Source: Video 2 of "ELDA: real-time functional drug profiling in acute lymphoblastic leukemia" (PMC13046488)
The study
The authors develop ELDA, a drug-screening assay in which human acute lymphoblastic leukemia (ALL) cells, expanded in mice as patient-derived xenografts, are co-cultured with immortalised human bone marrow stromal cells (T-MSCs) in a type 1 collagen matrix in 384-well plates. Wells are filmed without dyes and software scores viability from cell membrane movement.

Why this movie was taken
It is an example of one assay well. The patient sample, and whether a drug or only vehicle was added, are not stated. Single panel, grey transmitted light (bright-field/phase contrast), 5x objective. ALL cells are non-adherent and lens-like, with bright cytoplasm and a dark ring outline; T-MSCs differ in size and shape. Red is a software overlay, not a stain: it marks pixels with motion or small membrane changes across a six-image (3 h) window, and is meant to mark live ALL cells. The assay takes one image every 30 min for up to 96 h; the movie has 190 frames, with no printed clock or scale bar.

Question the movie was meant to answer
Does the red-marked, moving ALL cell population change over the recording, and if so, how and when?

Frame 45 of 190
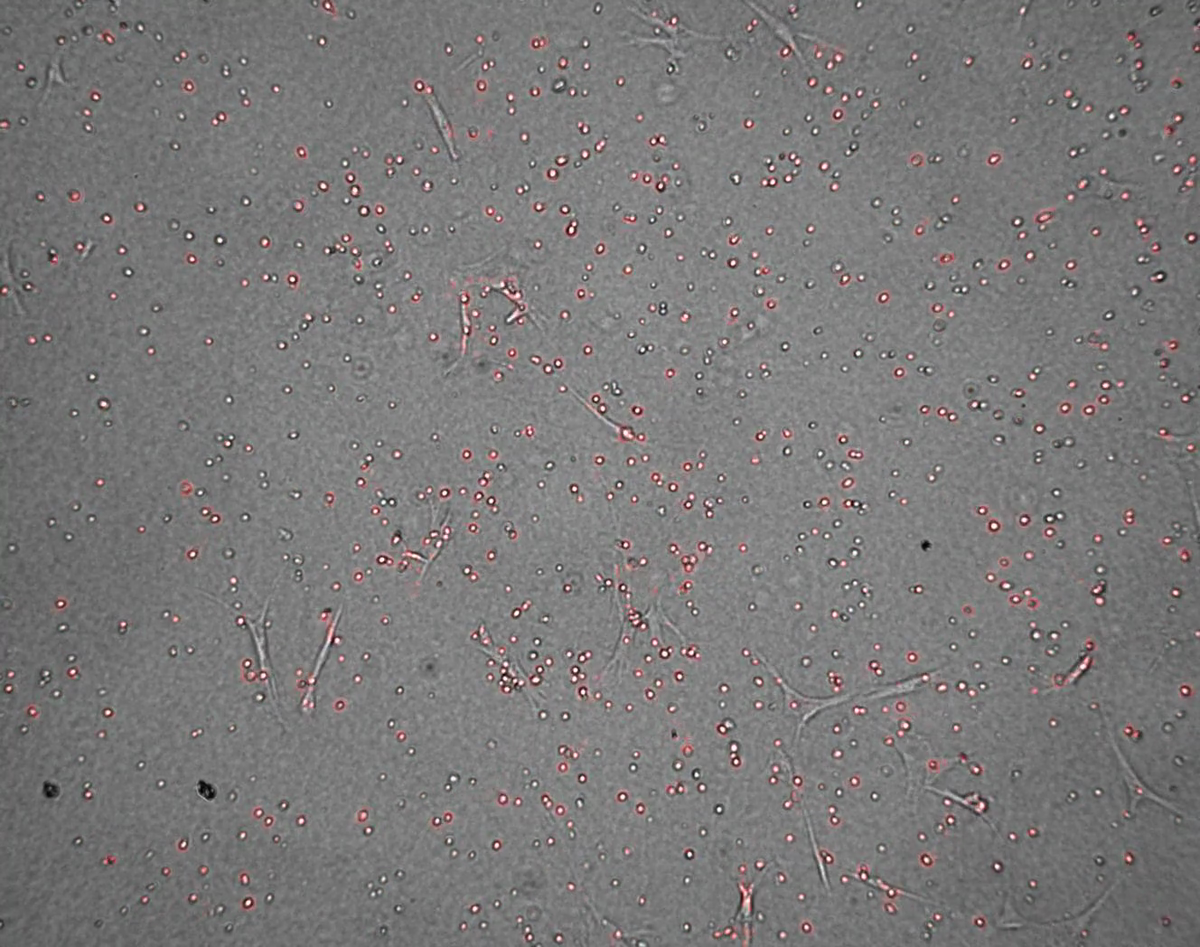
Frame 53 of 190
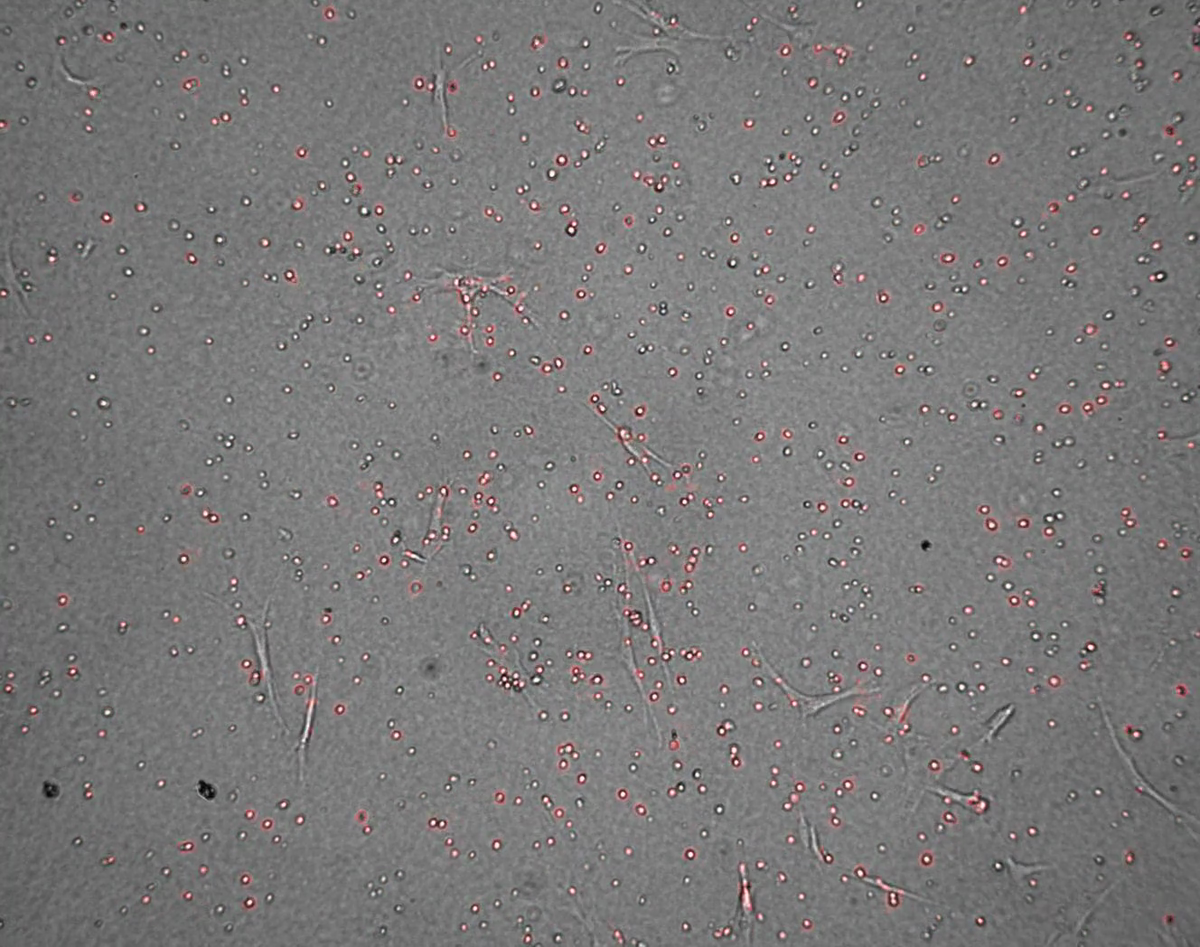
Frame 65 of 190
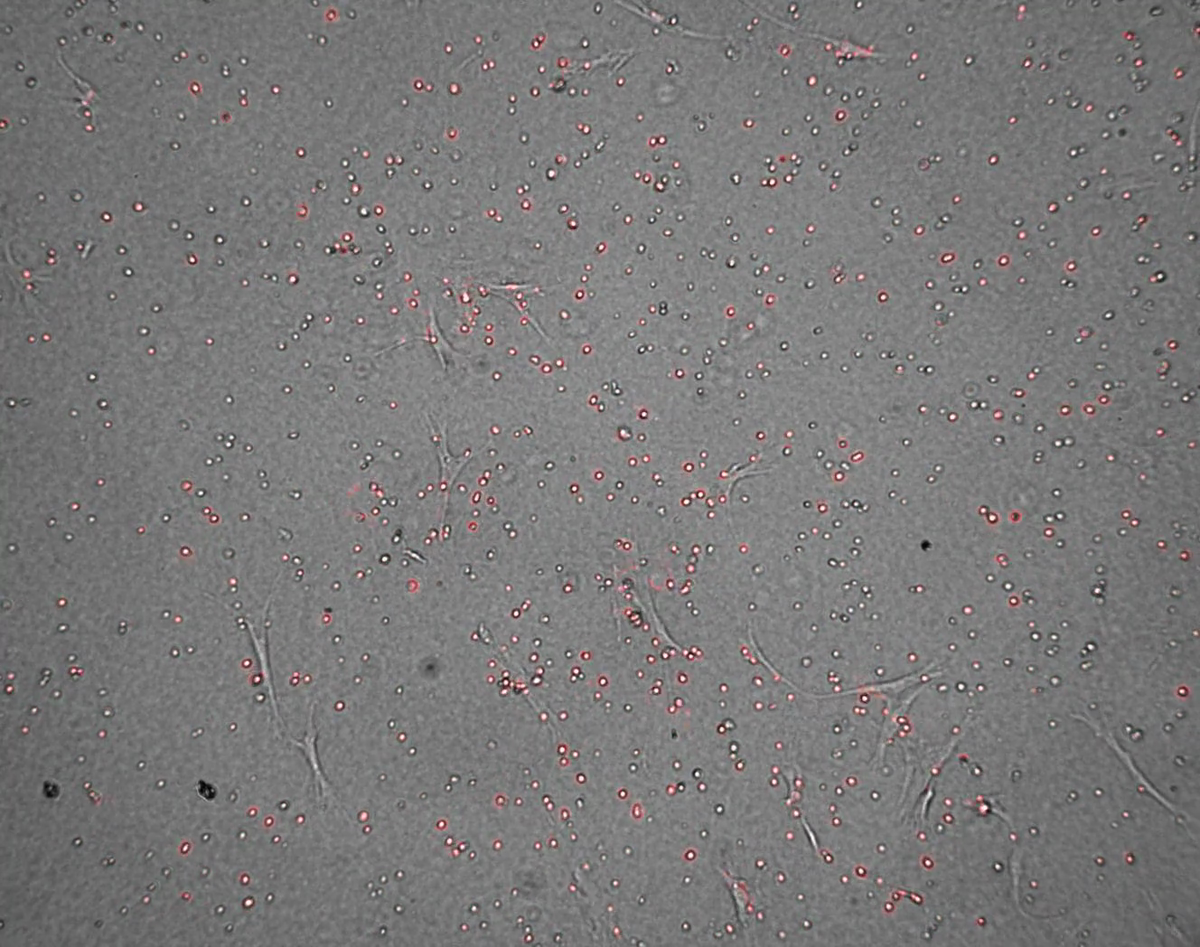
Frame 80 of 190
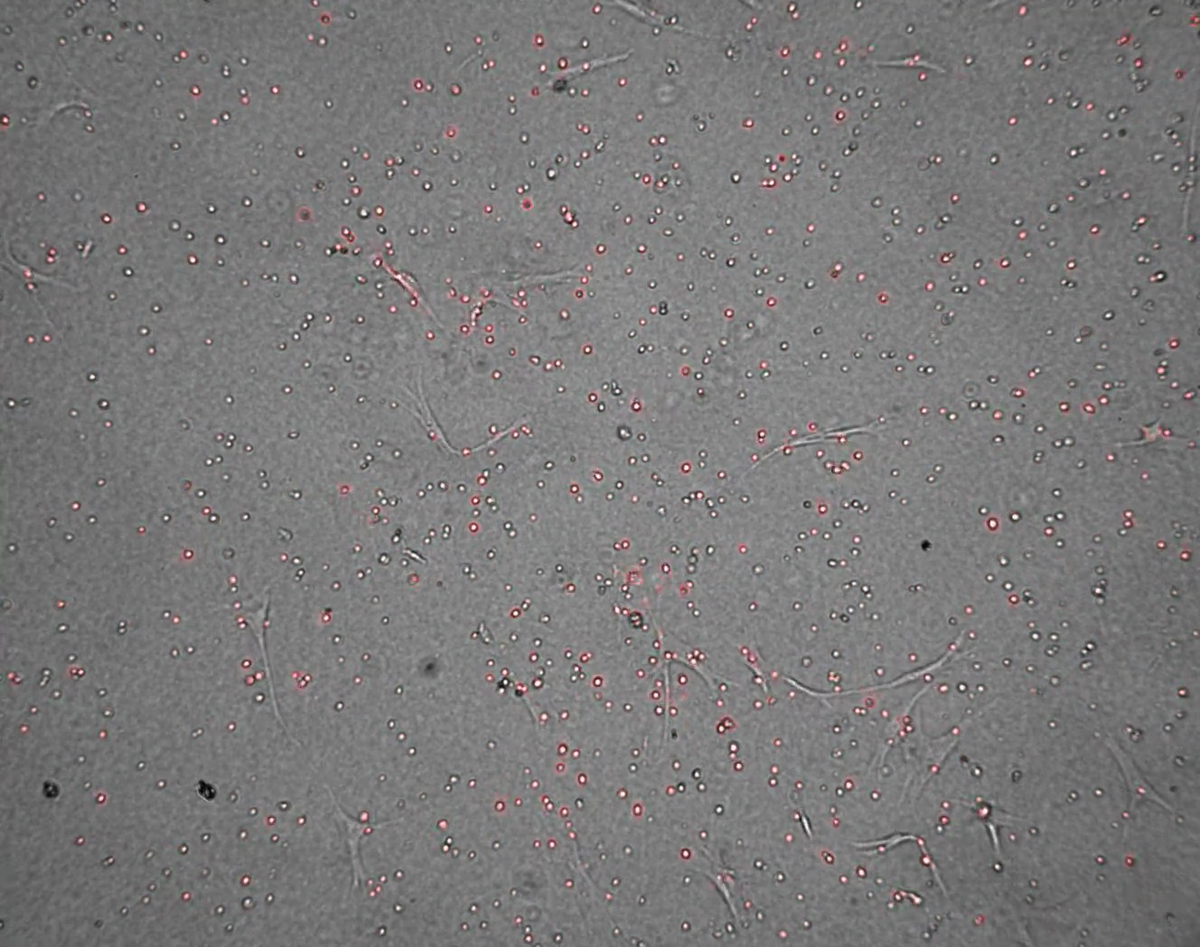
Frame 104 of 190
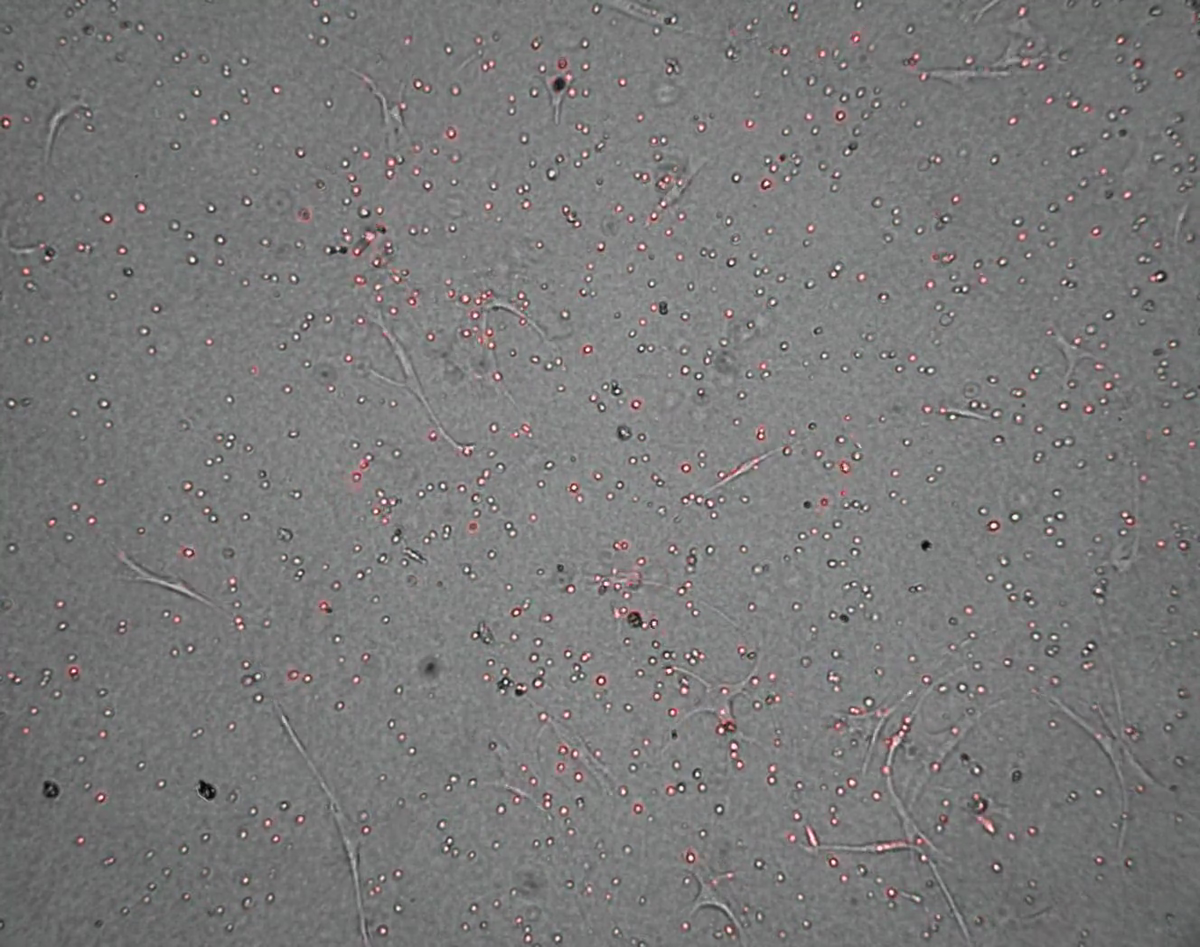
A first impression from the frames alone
One body is marked, falls silent and is marked again as stroma leaves and returns, although it has turned dark by then. Seen: the body carries a strong motion mark while the T-MSC spindle lies against it (frames 45-65). It is unmarked after the spindle glides away (frames 71-146) and darkens in place. It is marked again when a new stromal strand fans out around it (about frames 157-176). Bright-centred lymphoblasts along the same strand also gain or keep marks then. Inference: because an opaque, probably dead body regains its mark with stromal contact, part of the late 'recovery' is probably passive traction. The assay may therefore overcount live lymphoblasts most where stroma is most active. A true stromal rescue of the bright neighbours is not excluded. This is one body, but it serves as an on-off-on test inside the well.

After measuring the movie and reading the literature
Crawling stroma makes a dead-looking body look alive
A large cell that had gone dark and stood still for about 43 hours was flagged as 'alive' again when a crawling stromal cell reached and shifted it, an artefact the authors already describe for this assay.

First, what could not be tested: there is no death dye and the movie is compressed. Death, and pulling by stroma, are therefore inferred.

The assay calls a cell alive if its pixels change over three hours. The first reader picked one large round body that is marked, falls silent, darkens and is marked again when stroma returns. That sequence is real. The body, at (623,431), is strongly red until a stromal cell glides away; red fades by frame 69 and stays at background to frame 155 while the bright centre shrinks. A new strand lies beside it at frames 156-157. Red returns at 156, and the body jumps 1.6 px at 160. A whole-body shift removes most of the image difference; rotation adds little and a residual is left. Fixed debris never moves or reddens.

Among 12 strongly dark bodies that had been silent, 4 were re-marked, all with a strand arriving or passing. Only 2 of the 4 were already dark at that time: the target and a small one silent for 105 frames. In Video 3, 2 of 6 events inspected show small silent cells nudged and marked as a strand passes.

Several results limit the claim. The body was red without contact at frames 18-30, so its first silence may simply be death, and the on-off-on test is weaker than claimed. A close neighbour was not re-marked. Across the well, stroma-like change is commoner at re-marking (84 of 216) than by chance (0.163), but most events, 132 of 216, lie away from stroma. Overlay from passing cells paints 21 of 1,000 blank points. The population displacement test did not separate near from far events, and in Video 3 none of 8 fitted near events kept a shift. There is no well-wide late recovery to explain: red area falls fivefold and levels off. How much the artefact inflates the count was not measured.

None of this is new to the authors. Methods, Results, Figure 2B and the Supplementary Figure 1A legend say motile stroma displaces dead leukaemia cells and inflates viability, which is why they use 100 stromal cells per well and inspect every movie. Dragging of beads through collagen by contractile cells is also established.

What remains is a clear illustration, and a weak lead that lymphoblasts moving round a dark body also redden it. A death dye with uncompressed images would settle both.

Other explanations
1. Strand tip overlap painting the body red, about 12% as sole cause. For: a red rim at 156-158, before the first tracked jump; blank points do get painted. Against: the body itself moves at 160-168.

2. Residual life or stromal rescue of this body, about 7%. For: mismatch of 10.2 is left after shift and rotation, floor about 5. Against: 87 silent frames; the bright centre never returns.

3. Drift, focus or compression, about 1%. Against: debris is still and unmarked. Compression does zero small motions, so fine order of mark, contact and jump is unresolved; lag analysis peaks broadly at -2 frames.

4. First OFF is death rather than loss of contact: undecided, about 60% death. The body was red without contact at frames 18-30, yet remote pull through collagen could explain that; the neighbour at (640,436) falls silent at about the same time.

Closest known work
PMC13046488 (source, opened): same assay, same artefact, same cause. Left as new: only measured single-body examples inside one example well.

PMC6478854 (passages read): contracting myofibroblasts drag beads through collagen far from the cell, and passive dragging was subtracted from macrophage migration. Same physics; no viability readout.

PMC3316584 (passages read): carcinoma cells in 3D collagen displace embedded beads, strongest close to the cell. Same physics; different cells and aim.

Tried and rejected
Displacement test across the population: does not separate stroma-near from far events, so it is not used as support. Lag analysis: too broad to order mark and contact. Shift plus rotation: hardly better than shift alone. Blank-point control: shows overlay painting occurs and rules out Video 1 for this test. Two other large dark bodies were considered as the target before frames 45 and 157 fixed it. One script failed and one printout was cut off, so its tests were rerun.

